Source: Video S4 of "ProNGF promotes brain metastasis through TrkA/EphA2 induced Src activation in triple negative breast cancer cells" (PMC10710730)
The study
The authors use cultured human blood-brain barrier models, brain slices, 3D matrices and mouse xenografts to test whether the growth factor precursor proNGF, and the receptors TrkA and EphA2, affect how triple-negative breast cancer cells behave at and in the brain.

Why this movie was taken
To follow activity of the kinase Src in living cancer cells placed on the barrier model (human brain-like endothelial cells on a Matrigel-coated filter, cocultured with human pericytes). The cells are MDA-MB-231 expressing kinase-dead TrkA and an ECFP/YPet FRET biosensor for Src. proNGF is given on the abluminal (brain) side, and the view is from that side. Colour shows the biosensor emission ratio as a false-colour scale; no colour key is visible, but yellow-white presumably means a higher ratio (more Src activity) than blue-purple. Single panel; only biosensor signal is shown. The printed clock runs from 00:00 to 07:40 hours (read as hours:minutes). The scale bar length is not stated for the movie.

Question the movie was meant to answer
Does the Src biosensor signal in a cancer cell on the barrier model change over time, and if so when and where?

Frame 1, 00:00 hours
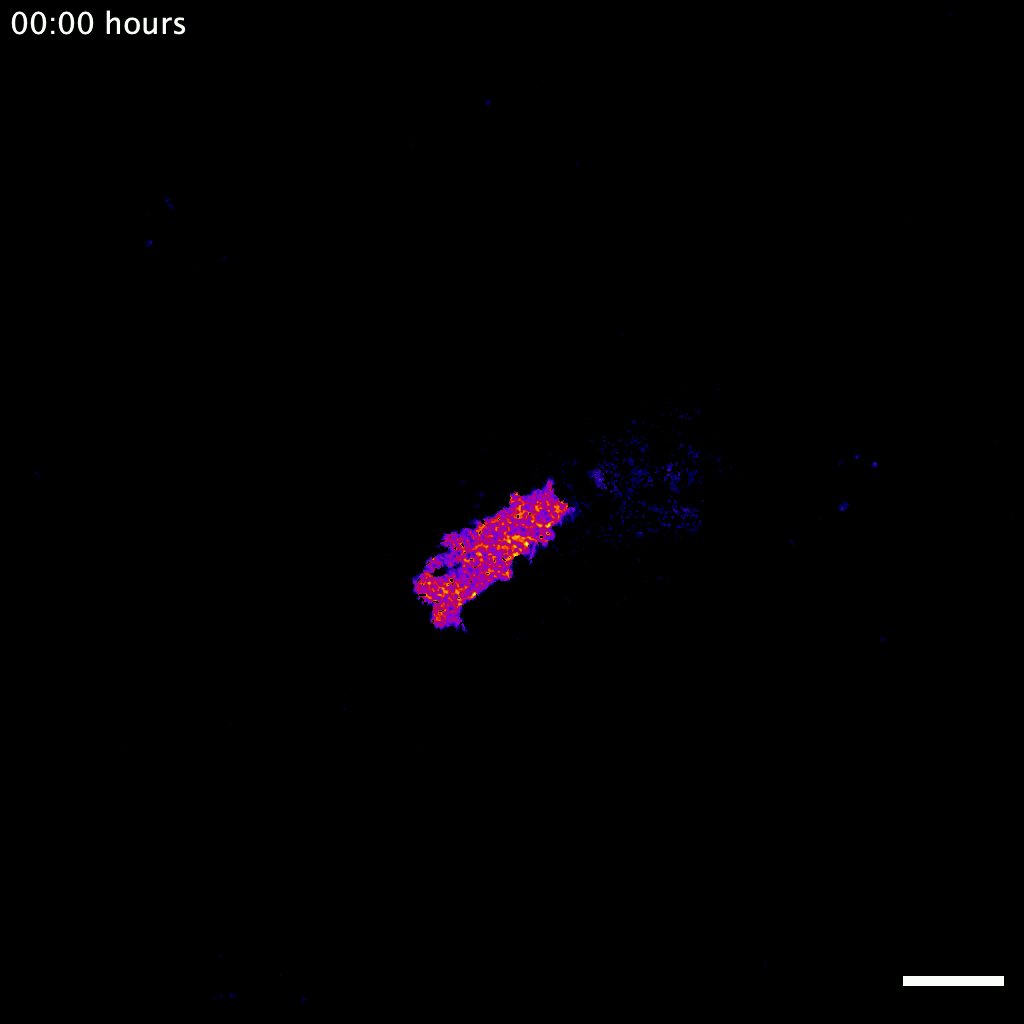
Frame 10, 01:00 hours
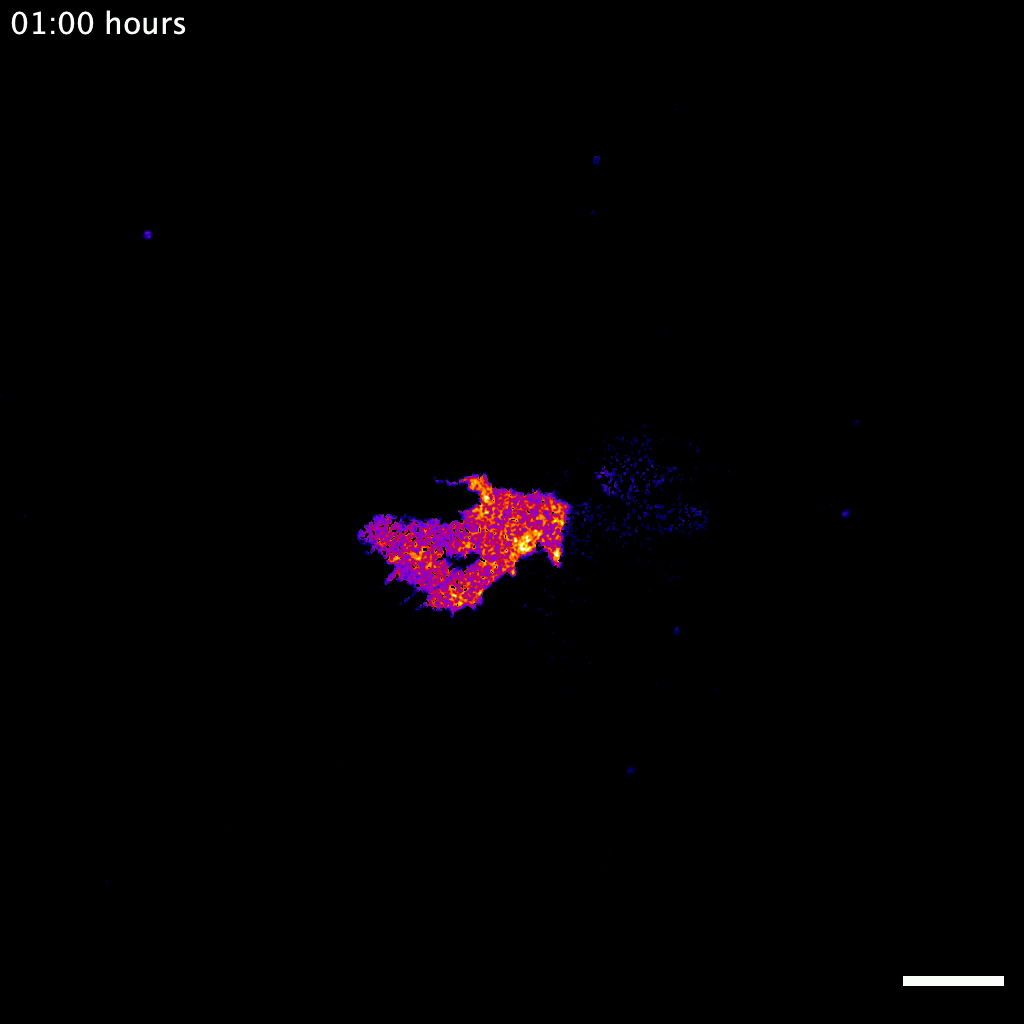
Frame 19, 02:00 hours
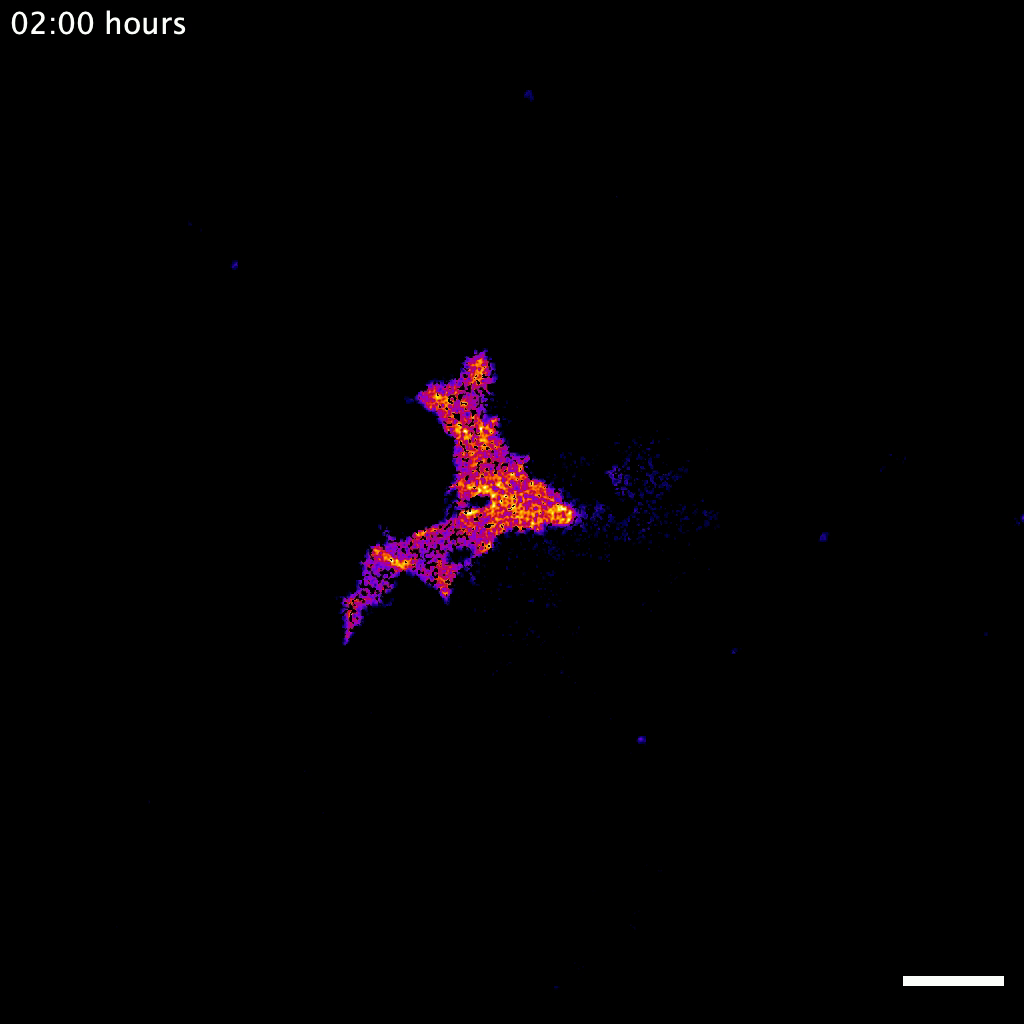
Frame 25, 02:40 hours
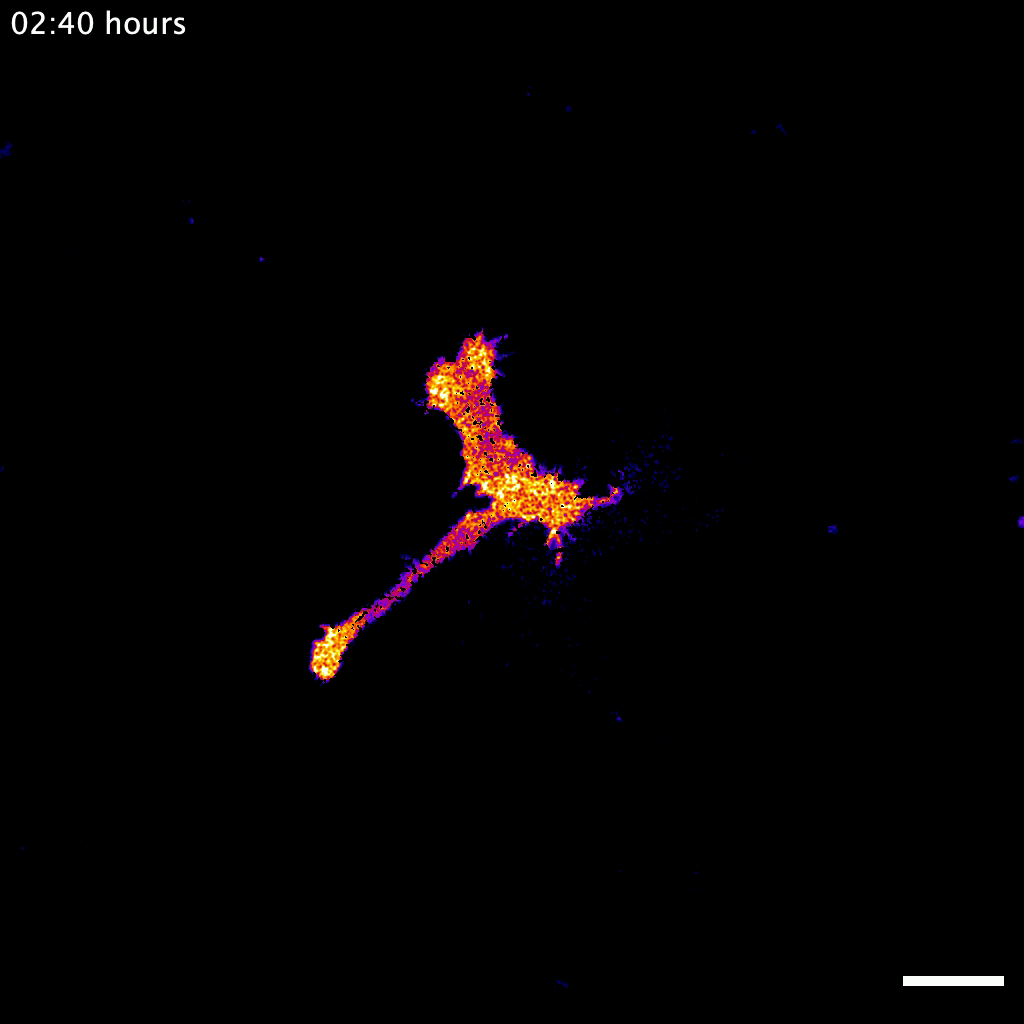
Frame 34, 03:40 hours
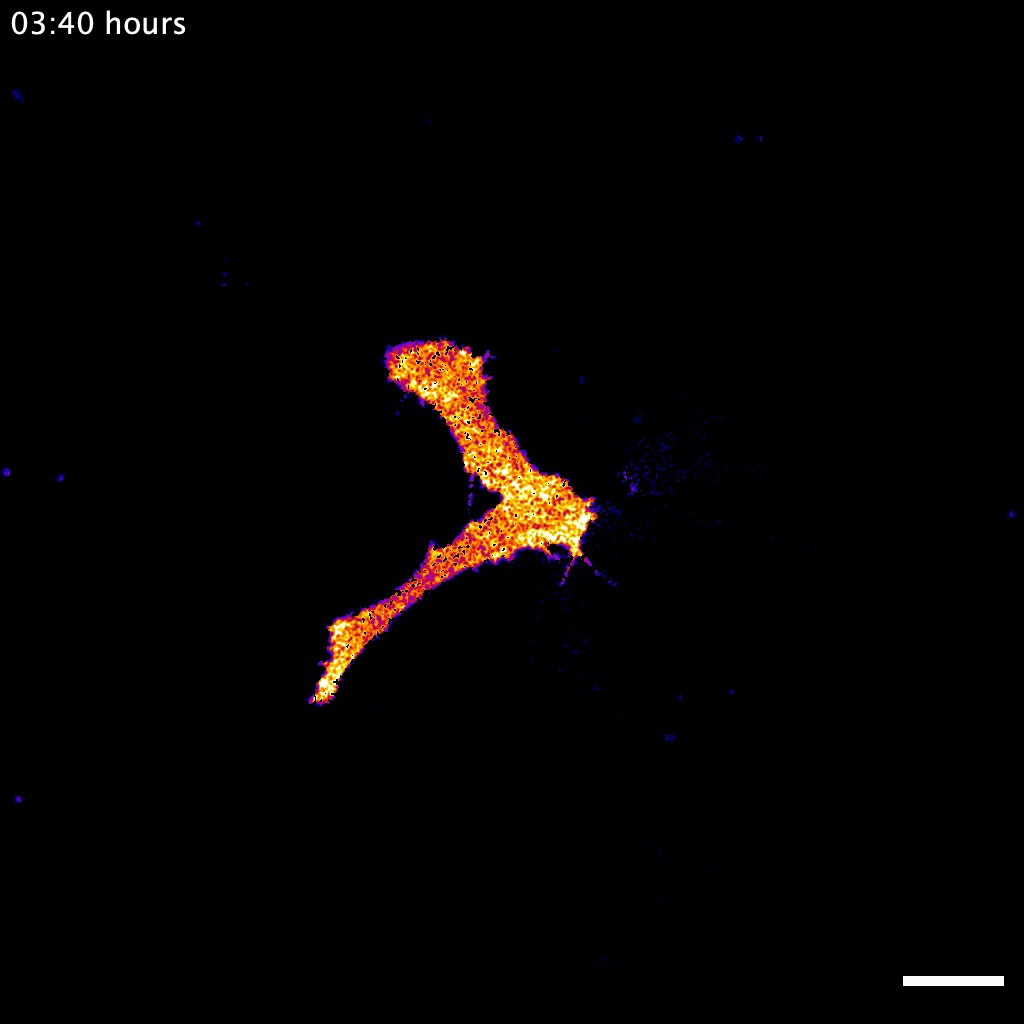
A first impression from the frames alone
Signal in this plane grows as the adjoining haze fades: possible transfer of one cell's contents through the barrier. Seen: the cell's footprint grows about threefold while its value also rises, and the haze next to the fixed end becomes almost undetectable without moving away. Both arms grow out from this side while the end beside the haze stays put. Inference: besides focal drift, haze and V-shaped cell could belong to one cell, with cytoplasm passing from a luminal part into abluminal arms. The haze's return at 03:00-03:20, as this cell dips, favours focus for at least part of the effect. A rounded profile persisting in the apparent luminal view would mean that any transfer is incomplete.

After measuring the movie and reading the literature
Fading haze: probably a blurred neighbour, not transfer
In one filmed field, a cancer cell under a model brain barrier spreads and brightens while a hazy patch beside it fades, but the patch is probably a blurred rounded body on the blood side, and the timing does not fit its contents pouring into the spreading cell.

Cancer cells crossing an endothelial barrier often push arms through while a rounded body waits on the blood side. The first reader asked whether this movie catches that: a V-shaped cell on the brain side grows and brightens as a haze at its fixed end fades, perhaps because contents pour through. The decisive tests, z-stacks and membrane or nuclear labels, do not exist for this single field, so continuity and cause remain untested.

The observation is real in this one cell. Over 24 time points its footprint grows 3.15-fold, its mean displayed ratio doubles, and the haze falls to about 4%.

The luminal movie suggests what the haze is. In the frames as supplied, a patchy rounded body lies over it, and a ring-shaped body partly overlaps the V's fixed end at 24 of 24 time points, by 14-40% of its disc. An orientation search could not prove alignment: a vertical flip fits the haze almost as well (0.62 against 0.64). Haze and patchy body change together over the first four hours (r=0.72, p=0.008), but not afterwards, when the haze is almost gone (r=-0.23). A blurred view of that body remains the simplest reading.

Transfer fits poorly. The V doubles its area in 100 minutes with no loss from haze or body. When both drop at 120-160 minutes the V hardly grows; they partly recover while it extends. Area and haze move oppositely in 13 of 23 intervals, near chance. Allowing a delay of one or two intervals gives no negative link; a weak one at three (r=-0.41, p=0.07) is one among many lags. The ring gains signal. Values are ratios, not amounts of cytoplasm.

Brightness, by contrast, opposes haze in 17 of 23 intervals (permutation p=0.004). At 200-240 minutes it steps up in vertex and both arms, pixel noise halves and background specks increase; then it stays flat. A focus or signal-quality change may contribute. Against this, edges sharpen only slightly, specks keep increasing while brightness is flat, and whole-cell Src activation could look the same.

Fig. 3F prints this field, with haze, both luminal bodies and a cartoon of one spanning cell. Figs 2, S4 and S5 contain no test of continuity. Protrusion followed by spreading beneath endothelium is already described (PMC10238207).

What remains is modest: the V may belong to the ring cell, but this is undemonstrated in 1 of 1 field. Transfer from the haze is not supported.

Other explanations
1. Haze body's contents pass into the V (about 5%). For: opposite long trends, touching bodies; V mean opposes haze in 17/23 intervals. Against: area opposes haze in 13/23 only; area doubles in the first 100 min with no haze or body loss; haze and body partly recover at 180-200 min while area grows; the lagged test for delayed transfer gives no negative link at 1-2 intervals (area vs body one interval earlier r=+0.57; area vs haze +0.33 and +0.29); at lag 3, area vs haze is -0.41, p=0.07 and body -0.33, p=0.12, weak and among many lags. A ratio is not an amount.
2. The V is the abluminal part of the luminal RING cell (about 50%; compatible with the main account). For: ring overlaps the V in 24/24 time points; cartoon draws one spanning cell. Against: only 14-40% of the ring disc overlaps, alignment is inferred, ring signal rises 93 to 279, no continuity data; two stacked cells fit too.
3. All brightening is real Src activation (about 25%). For: paper's reading, sharp edges throughout, uniform change possible. Against: concurrent noise and speck changes. Fig. 2C pSrc in bulk peaks at 60 min and falls by 120 min, unlike steps at 140-240 min and a plateau, but proNGF addition time here is not known.
4. The haze body is a second cell or fragment that dims or moves by itself (about 60%; compatible). For: patchy, no ring, falls to about 14% of start. Against: indistinguishable from focus; may be joined to the ring.

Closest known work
Nearest outside paper opened: PMC10238207 (passages): tumour cells on endothelium send thin protrusions below, then over hours change from spherical to flattened and spread underneath, imaged at several z-sections. Same sequence; it lacks this Src sensor and the pericyte/filter barrier model. PMC10710730 (opened, source): same field, one spanning cell drawn, no haze or transfer analysis. PMC8418531 (opened): weak signal and background subtraction distort FRET ratios; general caution, not tested on this movie. PMC6433661 (opened, one passage): electron microscopy of cells crossing brain endothelium, not live. PMC4531316 (abstract only): Src FRET at endothelial protrusions. Left as new: only a per-frame measurement of this one field, no new biology shown.

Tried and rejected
Inferno scale fitted poorly; Fire used, median distance about 12 but 95th percentile 63-73 from colour compression. Edge-width script gave NaN, fixed in a check. Ring radius unstable, unused. Luminal spots as z-fiducials: they appear rather than persist, suggestive only. Registration by orientation search: not decisive. Lag search: no supported delayed transfer; positive lags (area-body +0.57, area-ring +0.50 at one interval; V mean-body +0.54 and V mean-haze +0.46 at two) are unpredicted and uncorrected. Ring-to-V emptying: ring rises; interval r near 0.

